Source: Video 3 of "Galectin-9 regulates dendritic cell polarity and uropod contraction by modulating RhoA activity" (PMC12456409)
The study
The authors study galectin-9, a sugar-binding protein found in the cytosol and at the surface of dendritic cells, and ask what it does in dendritic cell migration. They use human dendritic cells derived from blood monocytes, with siRNA to deplete galectin-9 and recombinant galectin-9 protein to add it back from outside.

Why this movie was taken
It is one of three movies comparing cell shape during random migration: control siRNA (Video 1), galectin-9 knockdown (Video 2) and galectin-9 knockdown pretreated with recombinant galectin-9 for 48 h (this one). The cell is in a 3D collagen gel, with no chemokine gradient mentioned. Single greyscale panel; no fluorescent marker is named. The caption says spinning disk confocal microscope, 10x air objective, 37°C, one image every 2 min (the Methods give 4–5 min for time-lapse imaging generally). 18 frames; no clock or scale bar is visible in the frames supplied.

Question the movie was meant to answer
How do the shape and position of a knockdown cell given recombinant galectin-9 change over time, at its front and at its rear?

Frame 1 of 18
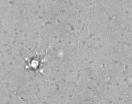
A human monocyte-derived dendritic cell sits in a 3D collagen gel, depleted of its own galectin-9 by siRNA and then given the recombinant protein from outside for 48 h. How such cells move depends on the matrix: in porous fibrillar collagen they are rounded and amoeboid and need ROCK, whereas in dense gels they are elongated, protrusive and ROCK-independent (PMC5936769). In the amoeboid mode, actin polymerisation pushes out a front that probes gaps between fibres, while RhoA/ROCK-driven myosin II contraction squeezes the rear and retracts the tail. Galectin-9 could bear on either end, since it binds and crosslinks surface glycoproteins and also acts in the cytosol. Protein added outside tests whether the surface pool is enough, though some could be taken up over 48 h. With no chemokine gradient mentioned, any front must arise from the cell's own polarity.

At this moment the cell shows no clear front or rear. Its body is compact, rounded and strongly refractile in this apparently transmitted-light view, and bright points surround it on several sides. These are probably the tips of short protrusions sampling the matrix, although optical halos at this low resolution could contribute. Faint, thin processes reach somewhat farther from one side, so there may be a weak bias, but no protrusion dominates. One frame cannot show whether the cell is motile, so the test is whether one side comes to lead and the rear follows.

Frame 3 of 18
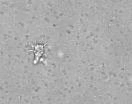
The cell has polarised and begun to move without an imposed gradient. Thin, branching processes first extended from one side while the body stayed nearly in place. The body then advanced quickly into the space they had probed, travelling roughly its own width while a neighbouring out-of-focus spot stayed put, which argues against stage drift. This order fits actin-driven protrusion finding a passage before the cell body commits. The body is now longer and less refractile, probably because it has spread and thinned, with a broad, spiky front and a narrowing back.

The rear is following: two bright knobs trail the body and have shifted forward with it. They are probably retracting tail ends, where myosin II would be expected to pull, though contractility is not visible here. I earlier read such points only as probing tips; those on the trailing side now look more like rear attachments. Whether both release cleanly will test rear function.

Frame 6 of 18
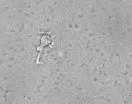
The cell keeps advancing at the front while its rear stays anchored, so it is stretching into a long tail. The body moves forward by roughly its own length, but the tail tip remains almost where the trailing knobs were. I read those knobs as retracting; they now look more like persistent attachments or snags on collagen. The two trailing ends have given way to one thin strand with a small splayed foot, so one may have been withdrawn or folded into the other.

A bright swelling at the tail base has moved forward with the body, probably cytoplasm drawn or squeezed out of the rear. That would fit contraction there, although pull from the front could also empty and stretch the tail.

The front first fans out fine processes, then becomes a broader, smoother edge with short side protrusions, probably actin-driven. Protrusion and body translocation are therefore working; complete release of the rear has not yet been shown.

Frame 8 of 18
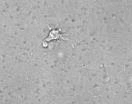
The cell has now released its rear, the step still missing at the last note. The tail tip first held its position while the body advanced and the splayed foot became less distinct. Within a single frame interval the whole strand, longer than the cell body is wide, then disappeared, leaving a compact, rounded knob on a short neck. The anchorage was therefore temporary. Stored tension, probably with myosin II contraction, likely pulled the tail in once its attachments gave way. Breakage or movement out of focus is possible, but no obvious remnant marks the old tip. The earlier swelling now forms the rear end, so it probably gathers retracted tail material, like a uropod.

At the front, the smooth edge gives way to several fine processes, the longest pointing sideways to the earlier path, and the body axis tilts that way. The cell is probably choosing a new route. Whether added galectin-9 restored this retraction needs comparison with the knockdown cell.

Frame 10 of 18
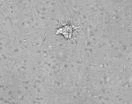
The cell finishes bringing in its rear, repolarises briefly in several directions, and then moves off on a new heading. First the neck shortens and the rear knob closes up on the body, which advances much less. This supports active retraction, probably by myosin II, after the anchorage gave way, although elastic recoil could contribute. The compact body then carries stout protrusions at several corners as well as fine processes, as if competing fronts were sampling different gaps in the collagen.

In the next interval the body shifts about three-quarters of its width toward the side where the longest fine processes had reached, supporting the earlier guess of a new route. Branched processes persist at this leading side, while the stout protrusions on the trailing side are no longer separate, so one actin-driven front seems to lead for now.

The rear moves with the body as a short, blunt wedge. Unlike the earlier advance, this step shows no long tail, so front and rear may be better coupled here, perhaps because fewer adhesions or fibres hold the back. A static spot nearby dims in the same interval, so the focal plane may have shifted and a thin strand could be missed.

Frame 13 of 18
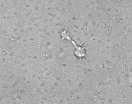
The cell has turned again and is advancing with its rear held back, so it is stretched between a compact body and a distant foot. It first broadens and pushes a ruffled front diagonally away from the branched processes I took as the leading route, which are left behind. The body then narrows, probes with several fine processes and keeps moving, covering about two body widths in all.

The rear is divided on the way. One interval before the tail is clear, a bright blob sits behind the body beyond a thin stalk, and a separate spiky process points back to one side. Now a single beaded strand ends in a splayed foot between those two places, and within about a quarter of a body width of the bright rear knob seen two frames earlier. The foot may thus have stayed attached or snagged all along. But the blob lay more than half a body width away, so the rear ends could instead have merged, swung or re-extended, and a possible focus shift could hide the link. The beads are probably cytoplasm gathered along the strand.

The front-rear coupling seen last time was temporary. The body is now round with only short spikes, yet its latest step, about two-thirds of its width, is similar to those before it, so the stretched tail is not visibly stopping it.

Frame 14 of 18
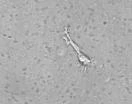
The cell keeps driving forward while its rear stays held, so the tail lengthens by roughly half. The body advances about two-thirds of its width on the same heading, as far as in the interval before, and changes from round to a wedge, with a pointed leading corner and several fine processes beside it. Actin-driven protrusion has probably resumed there. The tail's resistance has therefore not stopped the cell.

The foot now resolves into two prongs. Their ends remain near their former positions, while the fork between them lies closer to the body. This fits attachments or snags being pulled taut better than a competing front, though a small extension of the longer prong cannot be excluded.

The separate beads have given way to a continuous, thicker shaft that merges into the body. Cytoplasm has probably spread along it, and part of the body may have been drawn out. Myosin II may be loading this rear, but release has not yet happened.

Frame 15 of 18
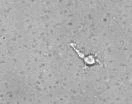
The cell has now released its rear a second time and is pulling it in faster than the body advances. The tail end moves forward by more than a body width while the body shifts only about half its width, so the tail loses over a third of its length. Both prongs are gone, and a blunt tip lies just ahead of their former fork. This supports attachments or snags under tension giving way, rather than a competing front, although loss of fine prongs from focus cannot be excluded.

The smooth shaft has become a thin strand with a large swelling at the body, probably cytoplasm being driven forward as the tail collapses. Myosin II contraction would explain this, with elastic recoil helping. The body rounds up at the same time, perhaps as it takes back this volume and tension falls.

A stout process with short spikes remains on the leading side, so the cell keeps its polarity while retracting. Some tail still has to come in.

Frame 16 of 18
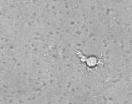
The cell is still drawing in its rear while its front has nearly stalled, so it is shortening more than travelling. The thick part of the tail loses about half its length, whereas the body advances only about a quarter of its width. The swelling moves forward, rounds into a compact knob and stays separated from the body by a narrow neck, probably gathering tail cytoplasm as the rear did after the first release. Myosin II contraction probably drives this, as continued shortening over another interval is harder to explain by quick elastic recoil alone.

The blunt tail tip has given way to fine, roughly parallel threads. These are probably retraction fibres, suggesting some weak attachments persist, though folded membrane is possible.

The body becomes rounder and slightly larger, consistent with taking back tail volume. Short, branched processes replace the stout leading process without reaching clearly farther, so the front is probably sampling gaps again before committing.

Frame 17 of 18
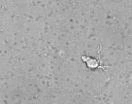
The cell finishes withdrawing its tail and puts out two long, thin processes, while its body stays almost in place. The thread-like tail tip beyond the rear knob is gone, so the last weak attachments have probably let go, though threads too fine or out of focus could be missed. The knob itself hardly moves. Its narrow neck widens instead, so knob and body become one tapered shape, probably as tail cytoplasm flows back into the body.

At the front, the short processes have become two diverging arms. One extends nearly two body widths to the side, and a shorter, branched one continues roughly along the old heading. This supports the earlier reading that the front was sampling gaps, with actin polymerisation probably driving both arms. The cell has thus kept its front-rear axis but has not chosen between routes. As reach alone did not predict the earlier turn, the longer arm need not win.

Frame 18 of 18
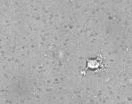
The cell has taken its rear knob into the body and drawn back both exploratory arms, so it ends the movie compact and nearly stationary. The side arm loses more than half its reach and the forward arm breaks into short, spiky remnants, so neither route was taken, though thin ends may have left focus. Actin-driven probing here is probably quickly reversible when no arm gains enough support.

A small bright foot on a thin neck, with a fine thread beyond it, now lies off a different rear corner. It is probably a new protrusion, although the old knob swinging round cannot be excluded. The front-rear axis I described as kept is therefore less certain.

Across the movie, this cell twice stretched a long tail, to at most about two and a half body widths, and twice pulled it in, so its rear can release and retract, but with delay. In the companion movies, the knockdown cell holds one tail end for about 14 min and stretches to about four body widths, whereas the control cell also draws tails of about two body widths but lets go of each within a few minutes. This cell's tail is thus closer to the control's. That is the direction expected of a rescue, but one cell per condition cannot establish it, and no contractility is reported.

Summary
A dendritic cell crosses collagen by coupling front extension, probably actin-driven, to rear release and retraction, probably assisted by myosin II. In other work on mature dendritic cells, blocking myosin II slows movement through collagen without stopping it (PMC6474329). This cell runs front and rear out of step. Using the caption's 2 min interval (the Methods' 4–5 min would more than double these times), it starts compact with no clear axis (0 min) and has polarised without an imposed gradient by 4 min. By 10 min the body has advanced while the rear stays anchored, stretching a tail. This tail collapses into a knob by 14 min. The cell then samples several directions and moves off on a new heading with a short rear (18 min). It turns again and draws out a second held tail (24–26 min), which releases by 28 min and shortens while the front nearly stalls (30 min). Two exploratory arms extend (32 min) and are largely withdrawn, leaving a compact cell (34 min). Net displacement is about five body widths along a path of about eight.

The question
The knockdown cell given recombinant galectin-9 protrudes, turns and translocates, and its rear, though often delayed, does retract. The front changes between fine branched processes, broader edges and short spikes (frames 3–10, 13–18). The rear twice lags as a long tail (frames 6–7 and 13–14) and twice comes in (frames 7–10 and 15–18). The companion movies give a first comparison. The knockdown cell keeps one tail end fixed for about 14 min (its frames 2–9), stretches to about four body widths, and still carries part of that tail for about ten more minutes while its body almost stops. The control cell makes tails of about two body widths but releases each within a few minutes. The longest tail here is about two and a half body widths, and its first end is held for roughly 6–8 min. Tail length thus moves toward the control, which fits rescue of the rear. Travel does not clearly follow: if the movies share a scale, the path here is about as long as the knockdown cell's and about 70% of the control's. With one cell per condition this is only suggestive. The movie also shows neither contractility nor whether the added protein acts at the surface or after uptake.

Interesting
1. Body advance slows from about half to a quarter to a sixth of a body width per interval as the second tail comes in (frames 15–17). Retraction and protrusion may compete for membrane, tension or cytoskeletal activity. Confidence is low, because the body moves least in the last interval, after the tail is gone, although the end of the first retraction was also slow and was followed by a new advance. Faster imaging with myosin II and actin reporters, plus ROCK inhibition, would test this.

2. The rear gathers into a refractile knob after both releases (frames 8 and 16), with beads along the second tail before it (frame 13). The knob may be a uropod-like store of tail cytoplasm that returns to the body. I am fairly confident that the knob recurs, less so about its contents. Cytosolic and membrane dyes with photoactivation could follow the flow.

3. Long processes do not reliably set direction: an apparently leading route was abandoned after frame 10, and both arms of frame 17 were largely withdrawn. Local pore size or adhesion may decide. Confidence is moderate, as thin processes can leave focus and the focal plane may have shifted around frames 10–13. Imaging collagen with labelled actin in 3D would test this.

